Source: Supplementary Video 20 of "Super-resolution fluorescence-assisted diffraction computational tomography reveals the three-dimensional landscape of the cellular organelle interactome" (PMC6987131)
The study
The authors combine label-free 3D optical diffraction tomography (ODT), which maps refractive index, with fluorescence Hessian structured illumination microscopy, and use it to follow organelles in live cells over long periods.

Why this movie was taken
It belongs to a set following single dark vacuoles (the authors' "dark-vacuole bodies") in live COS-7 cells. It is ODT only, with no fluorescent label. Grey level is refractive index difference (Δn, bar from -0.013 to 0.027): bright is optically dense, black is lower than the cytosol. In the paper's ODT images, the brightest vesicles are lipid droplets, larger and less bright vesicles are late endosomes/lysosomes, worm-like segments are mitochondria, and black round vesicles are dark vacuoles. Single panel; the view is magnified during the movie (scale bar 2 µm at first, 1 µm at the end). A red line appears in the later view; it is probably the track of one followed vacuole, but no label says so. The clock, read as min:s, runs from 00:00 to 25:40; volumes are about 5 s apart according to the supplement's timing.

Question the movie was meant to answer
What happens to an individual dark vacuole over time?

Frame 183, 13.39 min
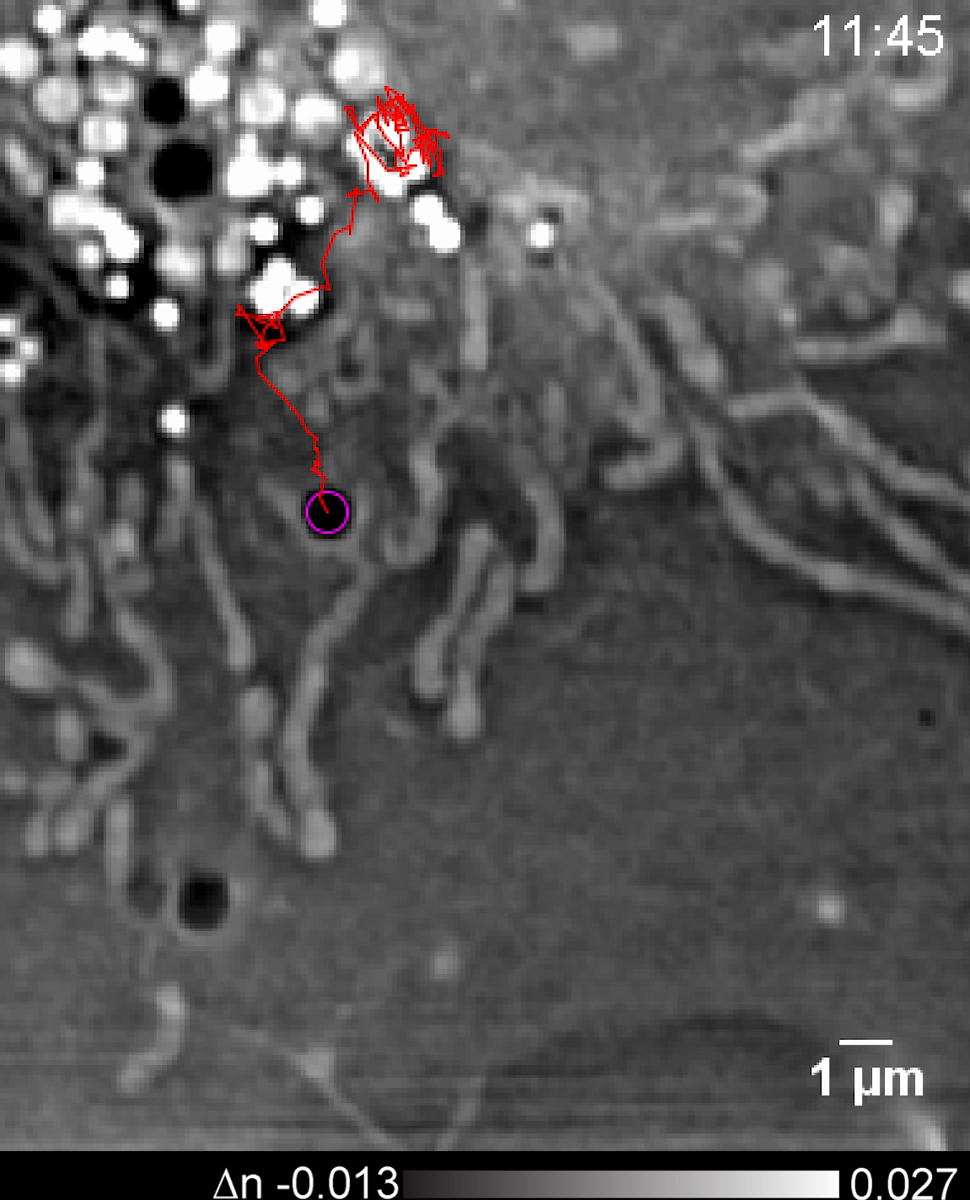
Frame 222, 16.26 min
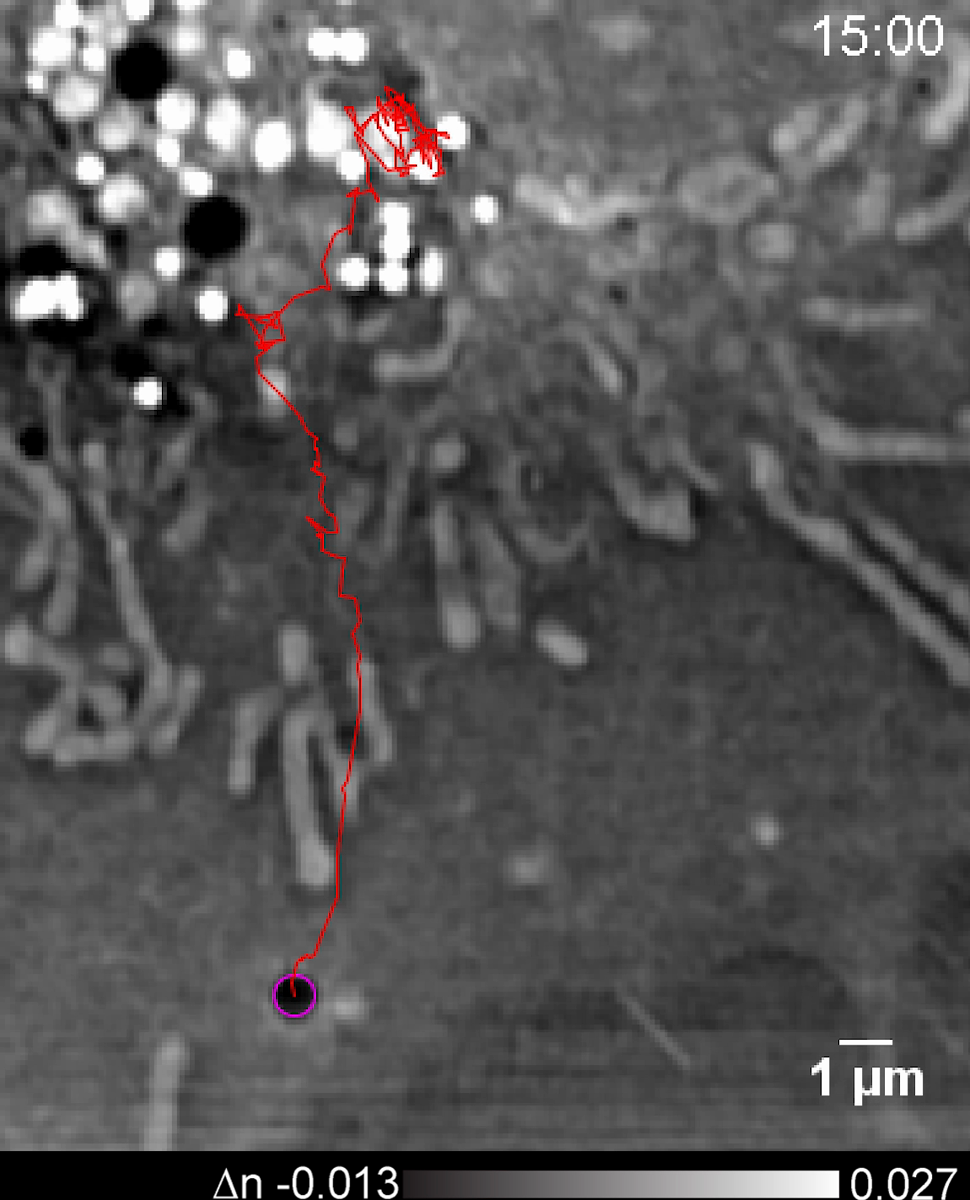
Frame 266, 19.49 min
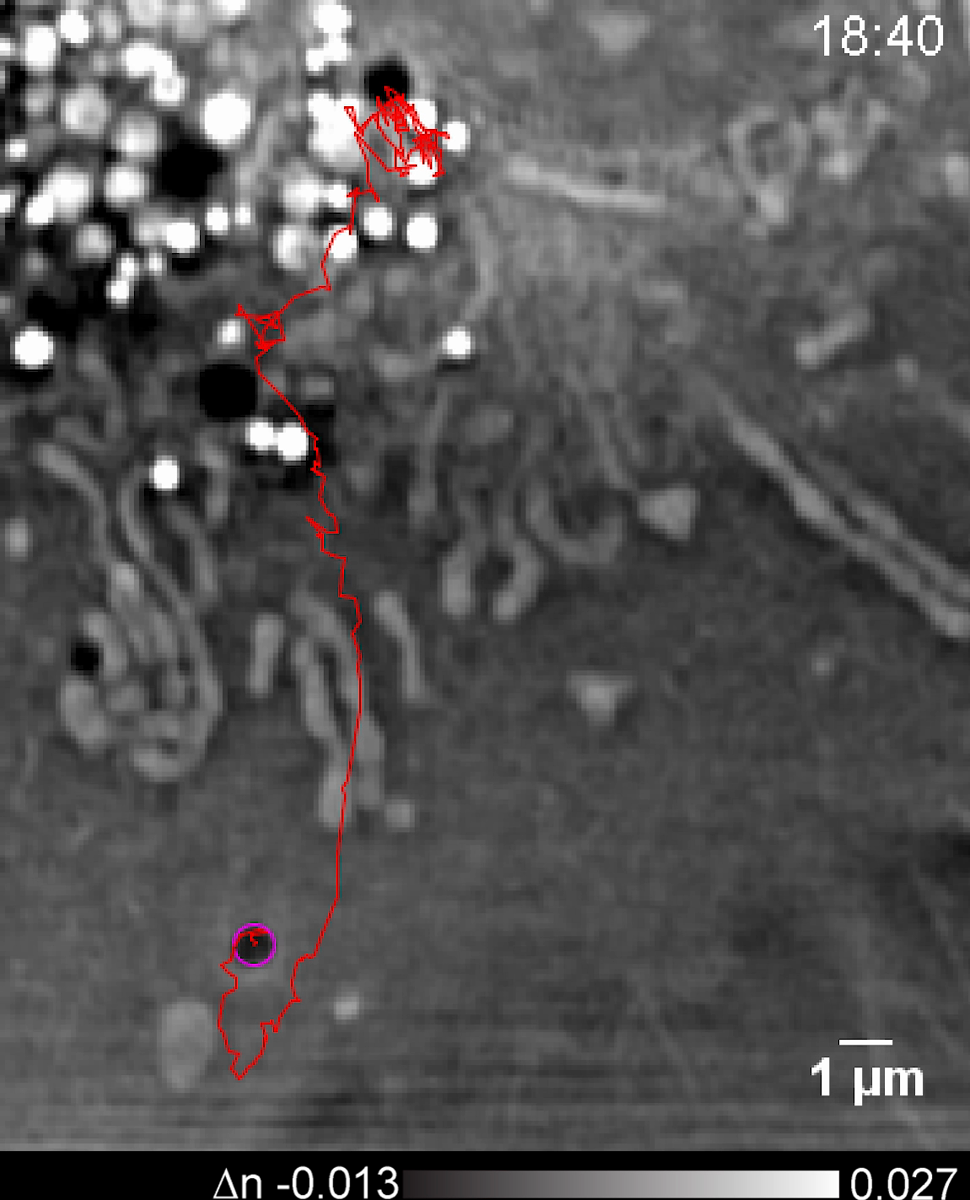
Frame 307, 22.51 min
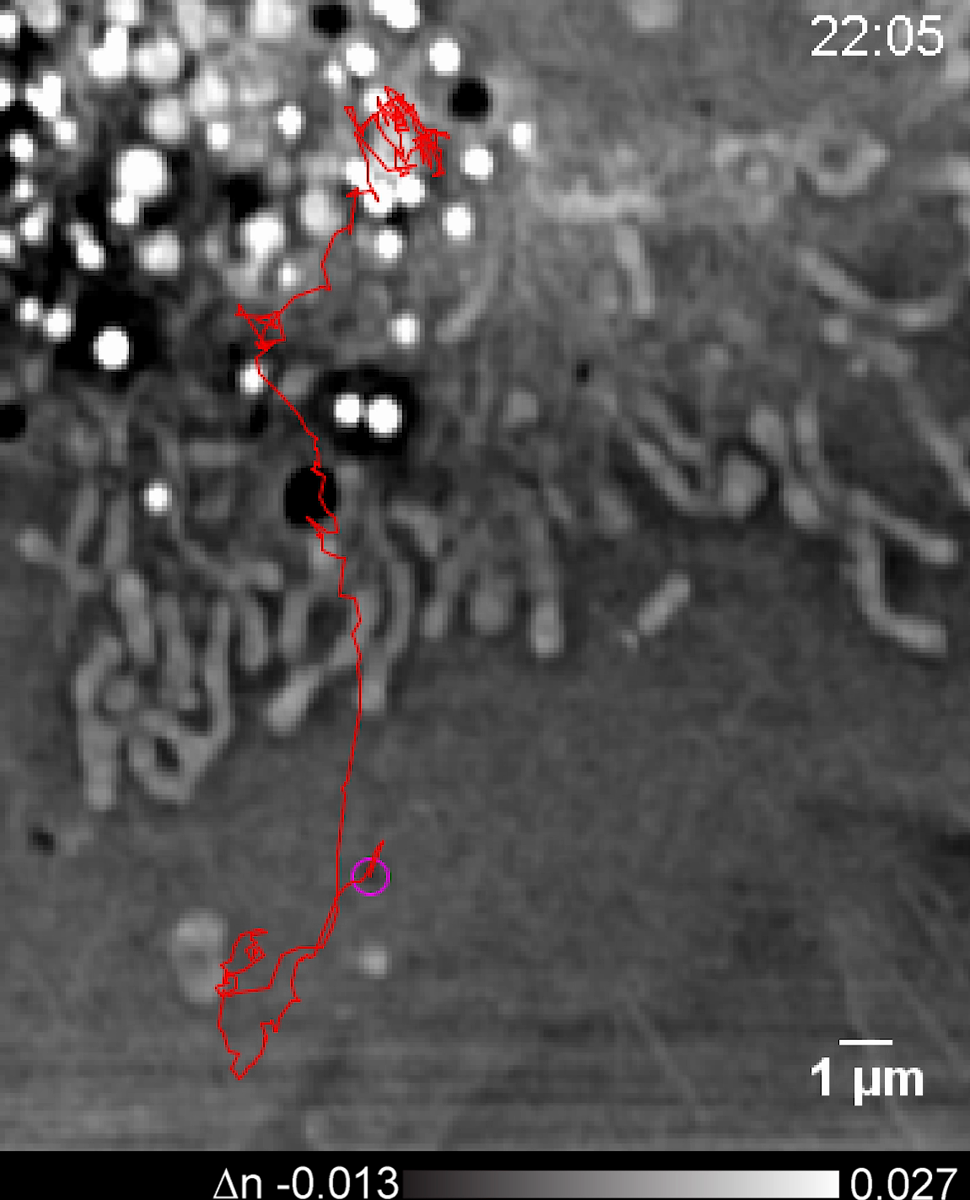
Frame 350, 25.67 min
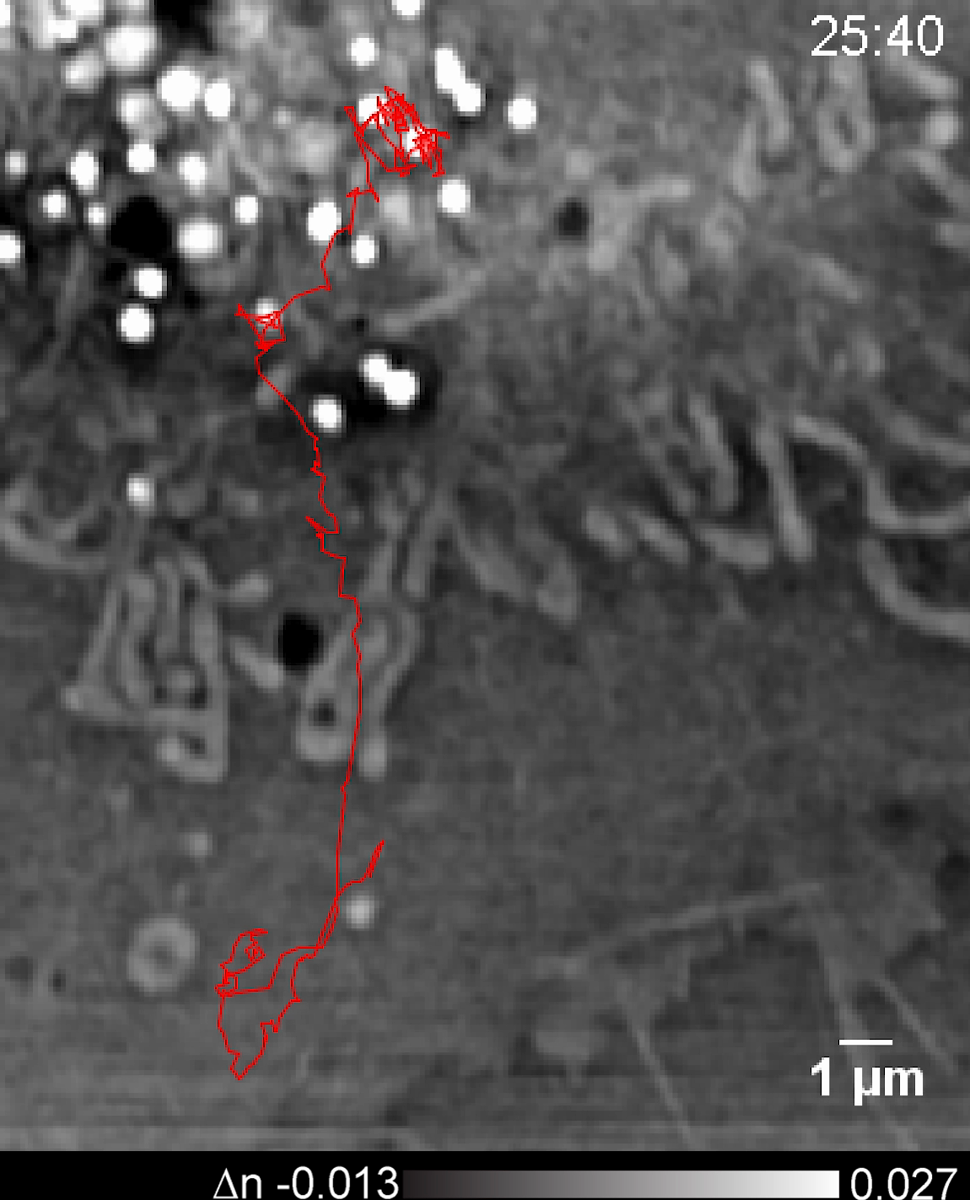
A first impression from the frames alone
Elongated mitochondria at the nuclear edge give way to a persistent group of rings. During the first ten minutes this area holds long, gently curved tubules. From about 16:30 compact curled or oval bodies are common, and by 18:10 to 19:00 clear ring-like profiles stand side by side. They persist to about 24:50. Meanwhile peripheral mitochondria largely stay tubular. The notes do not describe this regional change. Rings can form by end-to-end self-fusion, by detachment from tracks and curling, or as indented spheroids under stress; accumulated light dose is another possibility.

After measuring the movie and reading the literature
Mitochondria flatten, then look like rings
In one unlabelled monkey kidney cell, three mitochondria were followed as they changed from tubes into ring-like shapes, two beside the nucleus and one far from it, so this is not a takeover of the nuclear edge by rings.

What cannot be tested comes first: the movie is one optical section with no label, so 3D shape, membrane potential, ER contact and cell health are unknown. Regional ring counts also failed, because the detector was swamped by false hits.

The rings themselves are real; the regional story is not. In this one cell four ring-like mitochondria were followed, and three were traced to a tubule or rod. Two stand side by side at the nuclear edge through most of the second half. They come from the facing ends of a tubule that looked continuous at frame 174 and was parted by 176-178. The ends broadened and gained rims over the next two to three minutes, from about clock 11:10, earlier than first reported.

Two parts of the claim fail. A ring was at the nuclear edge at clock 00:10 and again near 05:00-06:20, then unrolled into a hook and rod. And the clearest conversion is peripheral: a rod 2.6 x 0.9 um at frame 256 became a 1.7 x 1.2 um patch by 268 and then a lasting ring.

For that mitochondrion, shortening with lateral expansion into a disc or cup is the best explanation; a tilting disc cannot give the longer rod, and the patch precedes the hole. For the right edge ring the order is the same by eye. The left is ambiguous: its tip looked like a small ring or hook before it broadened, and its width gave no consistent rise. Other evidence also cuts against a neat account. Integrated index in the rod fell by up to 30% during rounding before partly recovering, the closure score also accepts patches and hooks, some centres are darker than cytosol, and two of four rings reopen.

Ring-like mitochondria appear in all three other movies where mitochondria were viewed, but the sheet-to-ring order was followed in only one mitochondrion of one of them, Video 12. The paper describes its sheet and attributes it to ER pulling. Early rings here and in Video 19 argue against light dose as sole cause but do not exclude it, since all three traced conversions came after clock 11:00. Vacuoles were near two of the events, with no baseline rate.

Miyazono et al. described this geometry after an uncoupler and showed by volume EM that most such rings are indented spheroids. What is left as new is small: three scattered, drug-free conversions in one COS-7 cell. The 3D volumes would decide between disc, cup and loop.

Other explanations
1. Curling or end-to-end self-fusion. For: early ring opens to hook and rod; left tip hooks at 182 and opens late; rings with tails in Video 10. Against: patch precedes hole in the peripheral rod and, by eye, the right ring. Early 0.85, left 0.5, right 0.3, peripheral 0.1.
2. Change of plane or rotation. For: single section; profiles flicker; integrated index varies. Against: an edge-on 1.6-1.7 um disc cannot look like a 2.6 um rod; intermediates are continuous. 0.1 as the whole explanation.
3. Accumulated light dose or cell stress. For: all 3 traced conversions fall after clock 11:00; uncoupled mitochondria behave alike. Against: a ring at clock 00:10, early rings in Video 19, neighbours stay tubular. No low-dose control or viability readout. 0.2 as main cause; not excluded.
4. Dark-vacuole contact. For: a small vacuole at the edge-tubule gap, 174-190; followed vacuole about 0.5 um from the rod at frames 237-258, away by 261. Against: 2 coincidences, no baseline contact rate measured; it returned to contact range at 279-288 when the ring already existed; such contacts are common (tau 61.4 s). 0.15.
5. ER pulling, as the paper proposes for Video 12: ER not resolved here; untestable; 0.25.
6. A process specific to the nuclear edge: 0.05; 1 of 3 traced conversions is peripheral and is the clearest.

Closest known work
PMC5762872 (opened; Miyazono 2018), nearest: after CCCP, mitochondria of MEFs and HeLa cells shorten and expand at ends or midpoints into ring-like shapes within minutes, without fission or fusion; volume EM shows mostly indented spheroids or biconcave discs. Same: shortening, local expansion, ring-like profile, minutes, plateau. Differs, and all that is left as new: no drug or dye, COS-7, three scattered conversions in one cell while most neighbours stay tubular, and two rings that reopen. No EM or potential here.
PMC6987131 (source, opened): Fig. 4c tubule to sheet; ring sequel not described in the passages read.
PMC12211560 (not opened, abstract only): model of sphere-tubule transitions. PMC6798875 (not opened, abstract only): Miro1 and calcium-induced mitochondrial shape transition.

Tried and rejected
Whole-field annulus detector: false hits at tubule bends, discarded. Right-ring track after about frame 266: jumps to the left ring, discarded. Rod dimensions before frame 254: mask touches the lower image edge, discarded. Edge-end width masks: kept only as weak support for the upper end; no support for the lower-left end. Splice or gain artefact: not found. Entry from outside the view: rejected for the two late edge rings by backward tracing. Mass conservation as strong evidence: withdrawn, dips of up to 30%. Searches found nothing closer than PMC5762872.

